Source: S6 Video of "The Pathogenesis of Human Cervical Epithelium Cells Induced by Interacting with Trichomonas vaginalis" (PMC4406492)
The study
The authors adapted T. vaginalis (strain ATCC 30236) and the human cervical epithelial cell line Z172 to one shared medium (DMEM:YI-S, 2:1), grew them together, and examined the shape and gene expression of both.

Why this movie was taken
It is one of a set of live time-lapse recordings of Z172 cells with the parasite, supplied as pairs of transmitted-light (Nomarski) and fluorescence videos. This one is a single-panel fluorescence view. Green is AcGFP1-actin, expressed in Z172 cells from a transfected plasmid (pAcGFP1-actin); the file label says "anti-actin (GFP)", but the methods describe this plasmid, not an antibody. No parasite label is described. The paper's experiments used about 10 parasites per Z172 cell, with cells examined after 10 h of co-culture; its still series show one image every 30 min. The frame interval, duration and scale of this video are not given, and no clock or scale bar is visible in the first and last frames.

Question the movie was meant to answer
What happens, if anything, to the shape and GFP-actin signal of Z172 cells over time in co-culture with T. vaginalis?

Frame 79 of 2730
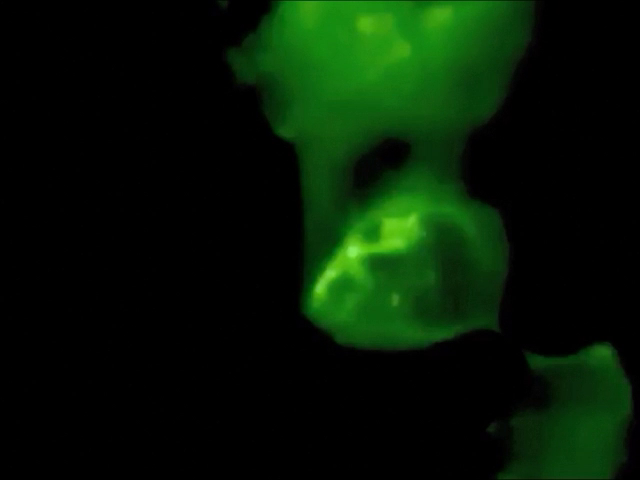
These are human cervical epithelial cells (Z172) sharing their medium with *Trichomonas vaginalis*, a parasite known from other work to adhere to epithelium and damage it with proteases and membrane-disrupting proteins. Epithelial cells hold their shape by cycling actin between soluble monomers and filaments, which form the cortex, anchor contacts and drive protrusion. AcGFP1-actin joins both pools, so diffuse signal reports mainly monomer and cell thickness, while concentrated signal suggests filaments or aggregates. Parasites and untransfected cells are dark here, but the paired transmitted-light recording of the same field shows a layer of neighbouring cells and a rounded parasite on the central cell's free corner. The authors title the sequence "Cytolysis"; that is their classification, not something this frame shows.

For now, the expressing cells remain spread, with continuous outlines and signal retained inside, which argues against gross rupture. The central cell concentrates actin in a branched ridge running from the side facing its upper neighbour to the corner where the parasite sits. Its dim region is the nucleus, which displaces cytoplasm; a nucleolus is visible there in transmitted light. Dim bridges around a dark gap join it to the brighter upper cell, whose flank bears small projections. A third, dimmer cell lies apart. One frame cannot show whether the parasite has changed the actin.

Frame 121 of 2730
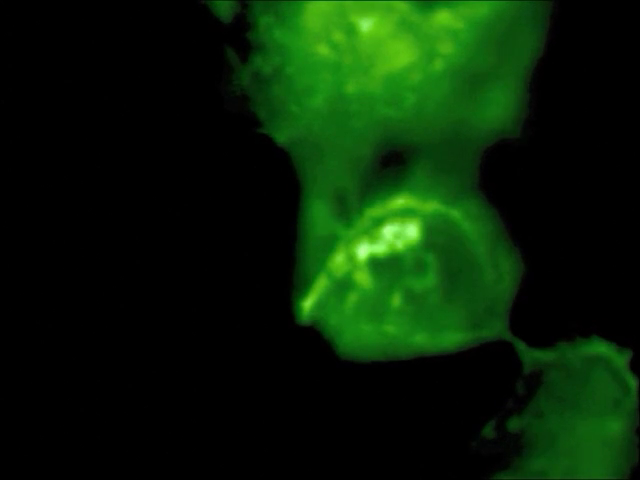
Parasites gather on the central cell while the epithelial cells stay spread and in contact. In the paired transmitted-light view one parasite becomes three on the central cell, one settles against its side and another on the upper cell. The central cell's outline broadens by roughly a tenth, and its pointed corner becomes joined to the third cell by a thin actin-containing bridge that then thickens. Either a protrusion crossed the gap or a fine existing tether filled with enough actin to be detected. Signal rises in every cell at once, which favours the second and also helps explain the narrowing gap below the upper cell.

The "branched ridge" is better read as two structures: a curved band, probably a cortical bundle, and an inner actin-rich clump that brightens by assembly, aggregation or thickening. Parasites lie over this part of the cell, so a response to contact is possible, but the ridge was there before most of them arrived. A small ring beside it may be an actin-coated vesicle, though its emergence partly reflects sharper image detail. Retained signal argues against lysis so far.

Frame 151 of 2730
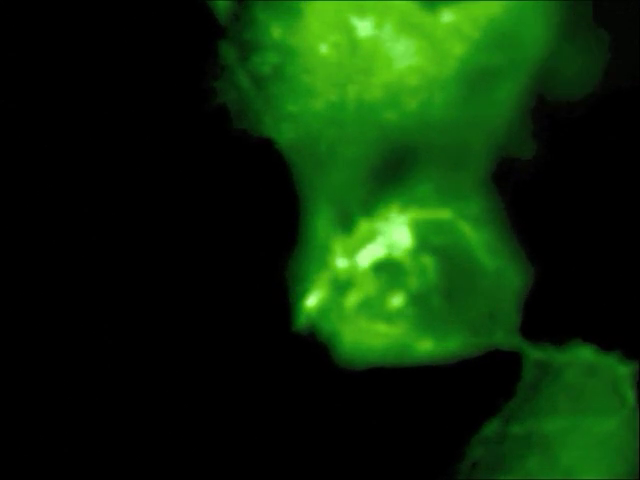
The central cell reorganises its actin beneath three clustered parasites while the group stays spread and connected. Its smooth cortical band breaks up on one side into separate foci, with the brightest at the free corner, while the other side straightens into a short segment that bends sharply at its end. A straight actin bundle usually means tension between anchor points, so contractile remodelling is likely. The inner clump broadens until it merges with the band, and a small deeper focus brightens, by local assembly or by aggregation of the expressed actin. The ring beside the clump loses its outline, which weakens the vesicle reading. In the transmitted-light view the parasites press on this region, so a contact response is plausible, though the timing alone does not prove it.

The third cell's perforated flank fills into a continuous margin and its bridge to the central cell shortens and broadens, as signal again rises in all cells. The upper cell gains a faint lobe near the neck, at the rim of a parasite. The larger lobe that appears abruptly above it coincides with a newly arrived parasite, which is either carrying signal or scattering light from the host, so it is not a host lamella. No cell rounds up or loses signal.

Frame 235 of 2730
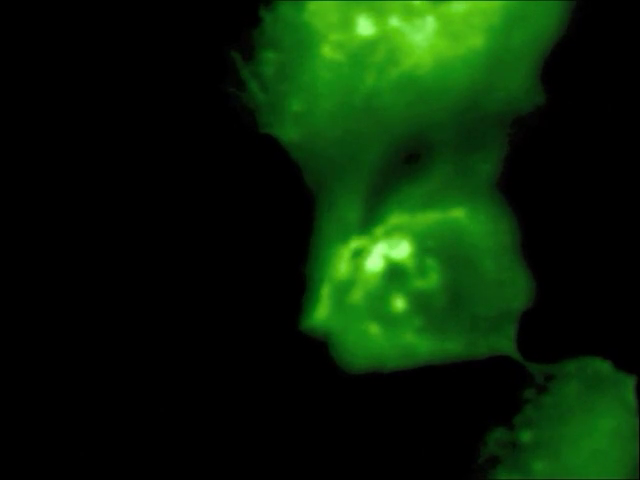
Most parasites leave the central cell, and the group keeps its shape while the actin signal falls in every cell. In the paired transmitted-light view the cluster of three drops to one at the free corner, while others gather on the upper cell. The upper cell's large faint lobe vanishes at once, as expected of a moving parasite rather than host membrane; the one by the neck fades. The upper cell's spiky opposite flank, the third cell's ragged edge and the thin sheet below the upper cell lose detectable signal, but transmitted light shows that the sheet between the upper and central cells is continuous. Thin lamellae therefore seem to be dropping below detection, with at most slight real withdrawal.

In the central cell, the inner clump separates from the cortical band, shrinks and becomes lobed, so their merger was temporary. The band loses its bent arm, while the scattered foci on the other side rejoin as strands, suggesting actin turnover after parasite contact eases. The neighbouring ring sharpens into an open hook, further weakening the vesicle reading. Cell bodies still retain actin.

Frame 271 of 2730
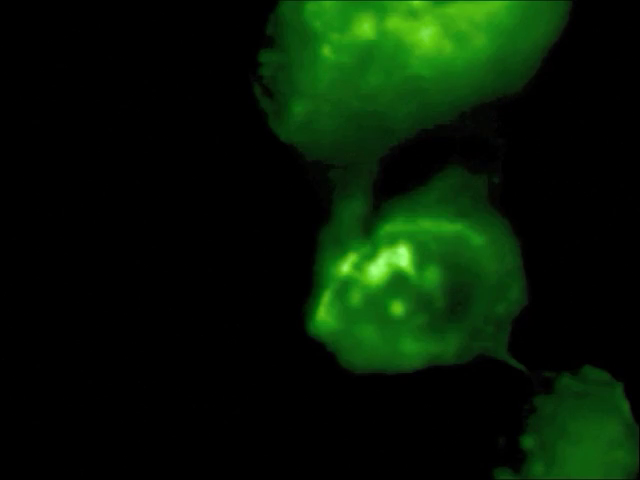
The cells keep their thin connecting sheet even though its actin signal disappears. The small hole beneath the upper cell seems to enlarge, join a second and open to the outside, yet the paired transmitted-light view shows unbroken, granular cytoplasm across the same place, with a continuous outer edge. Signal in the upper cell falls by about a fifth at the same time, so the thinnest cytoplasm, holding least actin, goes dark first. The narrowing strap and the barely detectable tether to the third cell can be explained the same way, as can the specks left where that cell's ragged flank fades.

The central cell does change inside. Its cortical band becomes a smoother arc, which suggests tensioned cortical actin, and the hook shrinks to a faint spot. Dim cytoplasm persists beyond the arc, so the band is not the edge of the cell. In transmitted light the cell lies flat, with clear borders against its untransfected neighbours; one parasite remains beside it and a granular cluster sits over the edge nearest the upper cell. Neither contact failure nor lysis is visible here.

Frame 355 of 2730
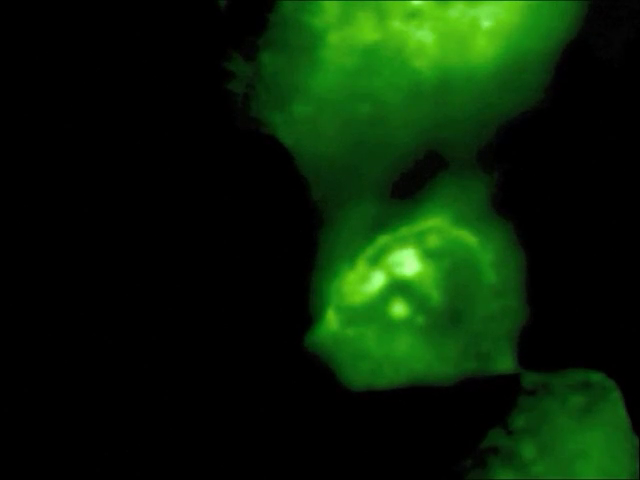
The cells hold their contacts throughout, while their actin signal first falls and then rises together. The strap to the upper cell fades to a stub and the third cell's tether disappears; later both return in the same places as every cell brightens. The paired transmitted-light view shows the sheet between the upper and central cells intact even at the dimmest point, so the junction did not break and reseal. The matching rise in all cells points to a change in illumination, focus or display. The filling of perforations near the central cell's corner and the fuller lower edge may be partly real spreading, but the same rise would produce them.

The central cell's internal actin does turn over. It links its cortical foci and band into one smooth arc, which later becomes peaked and wrinkled, probably as tension eases. The inner clump narrows into a rod, then resolves into two bright lobes, while the deep focus stays put. One parasite remains beside the cell at the corner facing the third cell, and others lie on the edge of the upper cell. Despite this contact the cell stays flat and unruptured.

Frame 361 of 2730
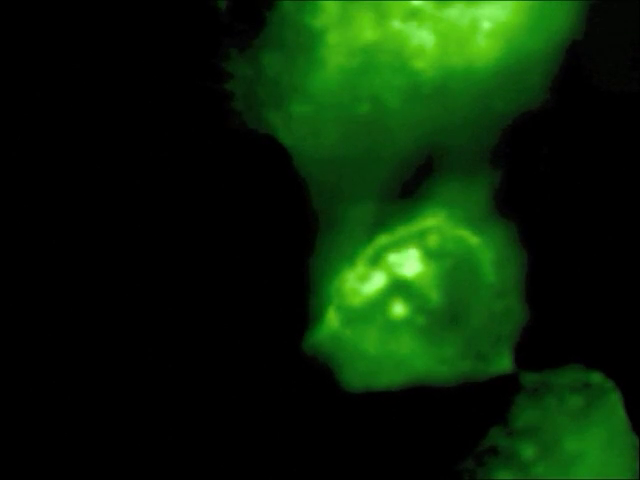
The cells barely change over this very short interval. The hole in the thin sheet narrows to a slit, the outer strap broadens, and signal fills the spaces between the upper cell's projections, but every cell also brightens by about 5%. The paired transmitted-light view shows the sheet already continuous and unmoved, so this is thin cytoplasm becoming detectable rather than lamellae sealing a gap.

The third cell's upper margin dips beside the shared corner, where the contact stays point-like. Brightening alone would not produce that. A second parasite has just moved over this corner in transmitted light, so it may be pressing on or covering the margin; local edge withdrawal is also possible.

In the central cell, the inner lobe nearest the free corner curls into a hook, by local actin rearrangement or tilting of a clump, while the cortical arc and deep focus hold their positions. Parasite contact at the corner is renewed, but no host damage is visible yet.

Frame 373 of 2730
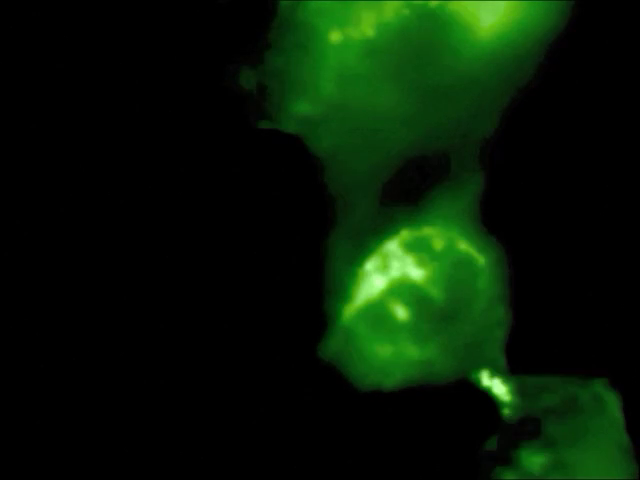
The central cell is found narrower, by roughly a tenth, after a break in the recording of unknown length, so its contraction was not seen to be sudden. Illumination steps at the same point in the paired transmitted-light view, where parasites have changed places and the cell's side now stands clear of an untransfected neighbour. Narrowing together with this opened space suggests real contraction or loss of adhesion during the missing time.

An intensely bright patch now lies where the central and third cells meet, then becomes a beaded strand. A granular parasite is wedged into that junction and another sits on the third cell. The patch may be host actin gathered at the parasite contact, or host material held by the parasite; a tensioned bundle alone is a weaker explanation. The holes beside it open as these bodies move.

The hole below the upper cell first looks veiled and then wider as signal falls, although the thin sheet there remains in transmitted light. In the central cell, the two inner lobes have joined the cortical arc as one tapered wedge, and the deep focus elongates, so it is not rigid. Cytoplasmic signal persists, arguing against lysis.

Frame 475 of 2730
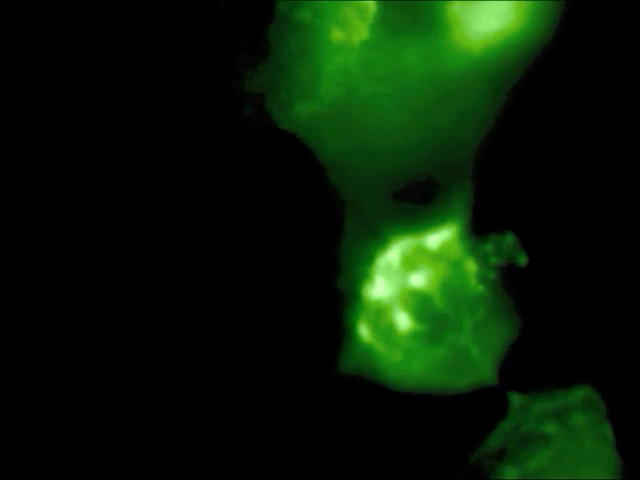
The central cell contracts and builds a thicker actin cortex as parasites cluster against its shoulder. Its outline narrows further, and in the paired transmitted-light view it rounds slightly. The intense patch at its contact with the third cell vanishes as the parasite there shifts, leaving a thin tether that soon breaks; so brief a signal is poor evidence for a stable bundle.

In the central cell, the wedge separates into the cortical arc and an inner bar, then a new strand extends the arc down the flank above the free corner, probably by cortical assembly under contraction. The bar later breaks into foci, and the arc peaks toward the strap to the upper cell.

Late on, a smooth lobe appears beside that strap and is replaced by a granular, actin-containing projection lower on the shoulder. Both coincide with parasites packed against this edge in transmitted light, so neither is good evidence of a bleb. The first is probably a parasite lit by, or carrying, host signal; the second may be host membrane and actin pulled out or taken up at the parasite contact. The cell body keeps its actin, so this contact has not yet ruptured it.

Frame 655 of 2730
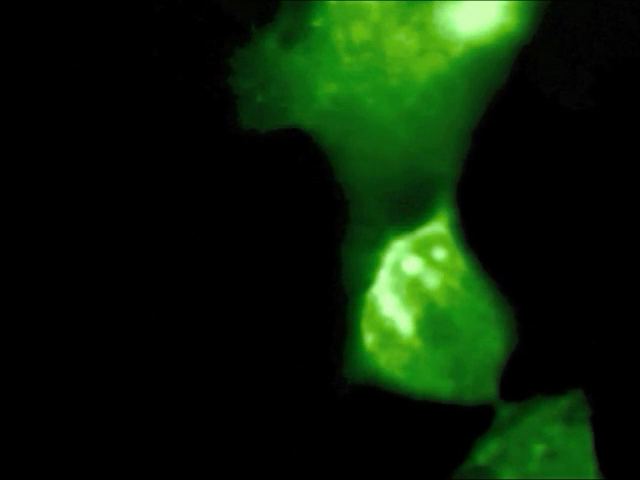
The central cell goes on contracting rather than spreading, with a parasite lodged against its shoulder. Its width falls by about a tenth, and in the paired transmitted-light view the space beside it widens, leaving its shoulder drawn up into the strap. It still rejoins the third cell early through a beaded tether, which persists as a short corner contact.

The hole below the upper cell fades under a dim veil and the upper cell's spiky flank becomes a broad lamella. Signal in the upper cell rises by about a tenth, and transmitted light shows a thin fan already present on that flank, so much of this is detection rather than new protrusion.

In the central cell, the cortical actin first breaks into clumps and a brief inner strand, then rebuilds into a continuous arc drawn to a peak at the strap, suggesting renewed tension. Rounded foci form beneath it, possibly actin-coated vesicles or aggregates.

The granular projection shrinks and disappears beside the lodged parasite. Actin-bearing fragments then appear apart from the cells and coincide with two crawling parasites, which are probably carrying host material; parasite autofluorescence is not excluded. The cell bodies remain unruptured.

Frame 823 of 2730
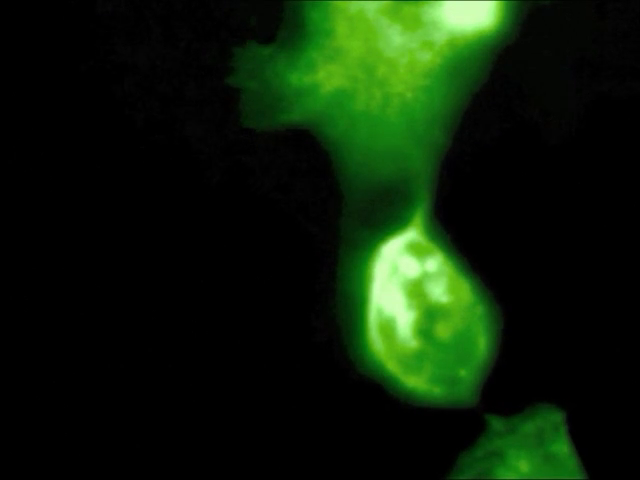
The central cell contracts towards a more rounded form and builds actin around its whole cell body, just as the last parasites leave it. In the paired transmitted-light view several still touch its edges early in the interval; by the end none rests on it. Its cortical arc first thickens on the side facing away from the free flank. Patches then appear along that flank and around the base, until a nearly continuous rim encloses a body about a tenth narrower. A thickening cell contributes, but the new rim suggests local cortical assembly, probably with myosin-driven tension. The strap to the upper cell narrows to a peak, and the tether to the third cell thins late to a trace.

The rounded inner foci crowd together but stay solid, favouring aggregates or bundled actin over vesicles.

The upper cell's lamella becomes notched, with a short-lived actin streak at its base, while its opposite margin draws inward. A bright fragment beside a parasite on a neighbouring cell probably contains host material. Narrowing is now progressive rather than cyclic. Similar rounding and rifts between cells follow *T. vaginalis* exposure in HeLa cells (PMC9696988), but cause is not shown here.

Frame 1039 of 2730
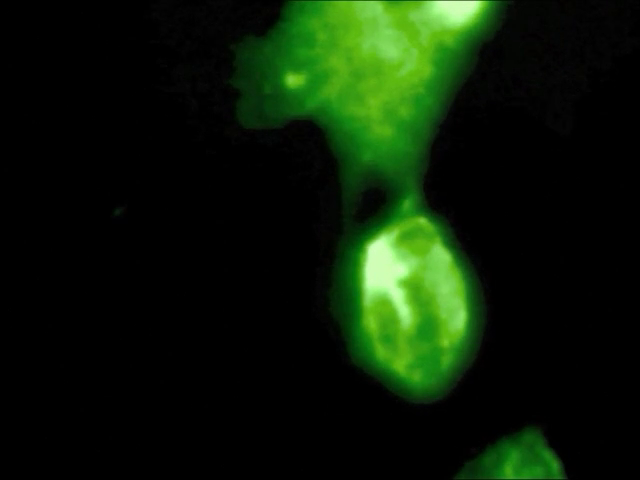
The central cell completes its separation from the third cell and settles into a rounder, more uniformly cortical form. The lobed, actin-containing material that briefly spans the widening break coincides with a parasite squeezing through the gap in the paired transmitted-light view, so it is parasite-associated or displaced host material rather than clear blebs. Fine fibres still run from the cell's corner after the parasite leaves, which suggests retraction from old adhesions. The third cell then draws away and the pointed corner gradually smooths, as cortical tension rounds an edge with less anchorage.

Inside the central cell, the crowded foci fuse with the cortical arc into one mass, which extends an inner strand toward the base. Late on, actin fills the free flank, so the cell carries strong signal on both sides. The peak at the strap flattens as the strap shortens and broadens. The neighbouring thin sheet opens a distinct hole, confirmed in transmitted light as a curved edge that forms under the upper cell while an outer strand stays in place.

The upper cell keeps its lamella and fills its notch; the streak at its base recurs and condenses into a persistent focus. The central cell shows no rupture, and no parasite remains attached to it.

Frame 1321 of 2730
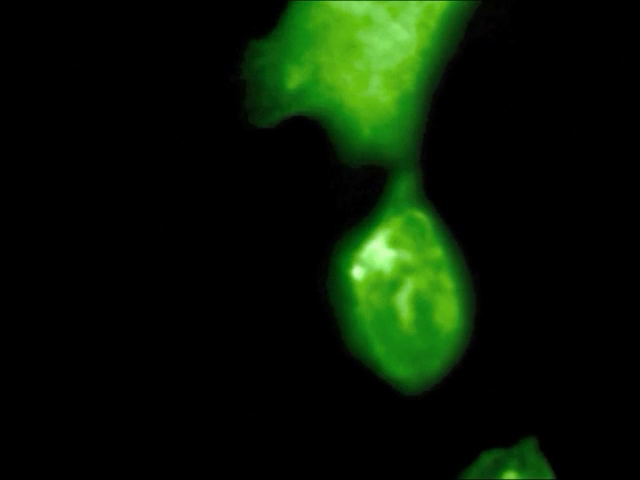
The central cell dismantles much of its dense actin, and its cytoplasm begins to turn granular. The large actin mass shrinks gradually, its inner strand separates into a short rod, and late on a compact focus remains at the outer shoulder. The rim fades along the free flank and base. The cell body loses about a fifth of its signal while the upper cell gains slightly, so filament disassembly, redistribution or slow loss from this cell is likelier than general bleaching. In the paired transmitted-light view its interior becomes coarser from about the middle of the interval, which suggests swelling organelles or vacuoles; the upper cell does not change in this way.

The thin sheet beside the strap seems to lose its outer side, but transmitted light still shows that strand and the enclosed hole. Its actin has dropped below detection, so the upper cell's blunted ledge is not evidence of membrane recoil. The bright strap lengthens and the central cell's shoulders taper into it, consistent with tension.

The upper cell's lamella narrows and its focus disperses, suggesting bundled actin rather than a stable aggregate. The third cell sinks further away. No parasite is attached to the central cell during these changes, so any injury would be delayed or caused by something else.

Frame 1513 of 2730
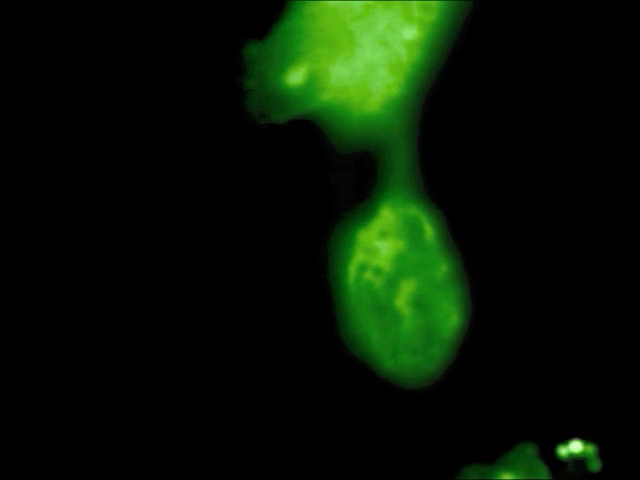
The central cell continues to unpack its dense actin while its cytoplasm fills with coarse granules and vesicles. The outer-shoulder mass first hollows into a loop, then loosens into a fine mesh. The compact focus beside it fades away, so it was not a stable aggregate, and patches along the free flank thin out. A thin arc around a dim, rounded area near the strap becomes clearer. The cell loses almost another fifth of its signal while the upper cell brightens slightly, so bleaching alone does not explain it. In the paired transmitted-light view its internal contrast is now more than a third higher than in the first part of the previous interval, while the upper cell's is not. This suggests vacuolation or organelle swelling in an injured cell, with the membrane still continuous.

The base rounds off, probably as cortical tension smooths an edge with less anchorage. The strap widens as it lengthens, so cytoplasm or membrane is probably feeding into it. The upper cell's lamella frays slightly, while its focus re-forms in place, suggesting recurrent assembly at a fixed site.

Bright, beaded material appears abruptly beside the third cell at the end; nothing distinct matches it in transmitted light, and its origin is unknown.

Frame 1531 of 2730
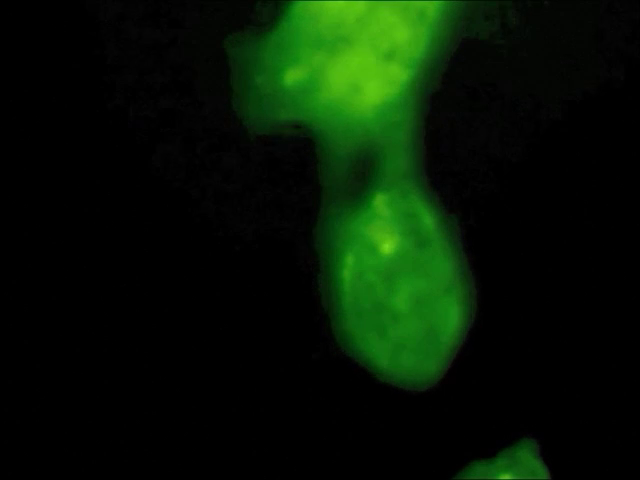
A break in the recording falls in this interval, so the sudden change in the cells cannot be timed. The thin sheet beside the strap, a wider upper-cell lamella and a skirt around the central cell's outer shoulder all appear in one step, just as dense actin in both cells dims and blurs. Illumination steps at the same point in the paired transmitted-light view, where the outer strand and the enclosed hole were present before and after. The sheet therefore became detectable again; it did not spread across.

The central cell's interior does look different after the break, packed with coarse vesicles, which continues the earlier granular change; the altered illumination exaggerates the difference. It keeps a compact inner focus and a short cortical streak at its outer shoulder, so some filament organisation was lost during an unknown time and some remains.

Afterwards the hole becomes veiled and faint material appears along the upper cell's opposite flank, both as a background haze rises, so neither is good evidence of spreading. The beaded material is absent after the break. The outlines remain continuous, with no rupture visible.

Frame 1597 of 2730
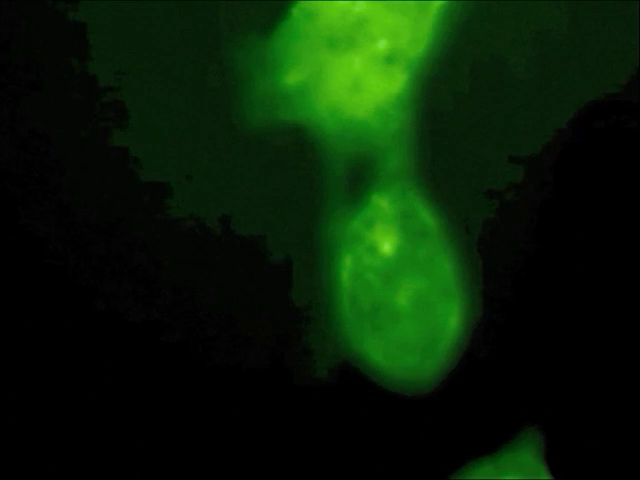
The cells largely hold their arrangement, while the central cell looks vesicle-filled and slightly broader. The strap and thin sheet still join the upper and central cells, and the small hole between them persists. The central cell keeps its inner actin focus, its short cortical streak and a fainter deep patch in nearly the same places, so its remaining filaments turn over only locally. In the paired transmitted-light view its cytoplasm is crowded with vesicles and its body has widened by about 3%, a small change that would fit early swelling.

The upper cell's focus stretches into a short streak. Its brighter look, a clearer actin spot in its body and the third cell's slight advance at the end accompany a step in background brightness, so they are weak evidence of change. The third cell loses the bright focus at its visible base.

A haze around the upper cell spreads early, then widens with ragged, blocky borders, as expected of out-of-focus light crossing a display threshold. Leaked actin seems unlikely, because the cell bodies keep their signal and outlines.

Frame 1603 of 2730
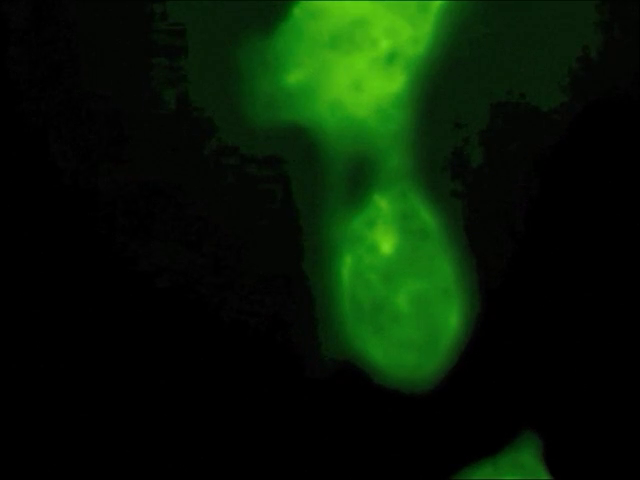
The cells barely change over this short interval, and their connections hold: the strap and thin sheet still join the upper and central cells around the same small hole. The haze around them retreats abruptly while every cell margin stays in place. Membrane cannot withdraw that way, and leaked actin would be expected to disperse gradually, so this strengthens the reading of out-of-focus light crossing a display threshold. The upper cell's actin spot and the third cell's tiny advance fade with the same brightness step, so they were not lasting changes.

Within the central cell, the actin focus beneath the strap looks fuller and more continuous with the bright point above it, and the outer-shoulder streak resolves into a finer cortical line. Local filament rearrangement is possible, but a slight focus shift could do the same. Small dark areas stand out a little more in the upper cell. The central cell still holds its actin inside a continuous outline, although the paired transmitted-light view shows its cytoplasm crowded with vesicles, so intact signal here does not mean a healthy cell.

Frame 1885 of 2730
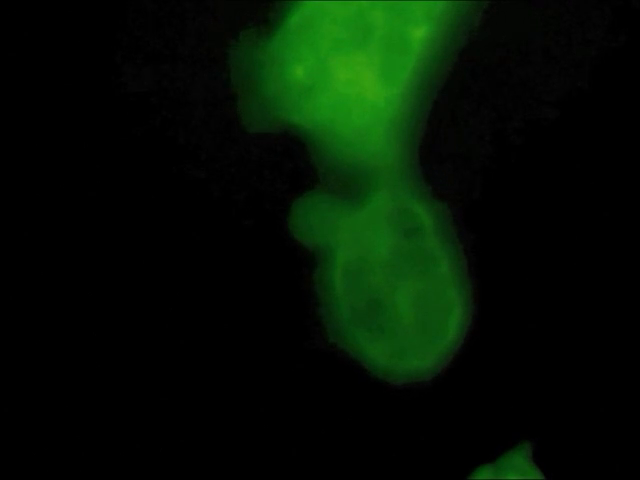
The central cell swells slightly, loses its inner actin focus and then pushes out a smooth, rounded bleb from the shoulder where its dense actin mass had stood. In the paired transmitted-light view its body widens by about 6% before the bleb, which starts as a tiny bulge near frame 1856 and reaches most of its size by 1885. The focus and shoulder streak fade first, so a weakened cortex probably yields to rising internal pressure. The bleb's signal is continuous with the cell body and it has no bright rim, as expected of a new bleb filled with cytoplasm before a cortex reassembles.

The dark rounded areas that become clearer in the cell match coarse vesicles seen in transmitted light, so vacuolation is likely. The cell body dims by about a third and the upper cell by about a sixth. Bleaching or a display change therefore contributes, but this cell loses actin signal faster.

The strap holds, though the hole beside it loses its sharp outline. The upper cell gains an actin spot along its opposite flank and the third cell draws back slightly. No parasite touches the central cell as the bleb forms, so parasite injury would have to be delayed; phototoxicity remains possible.

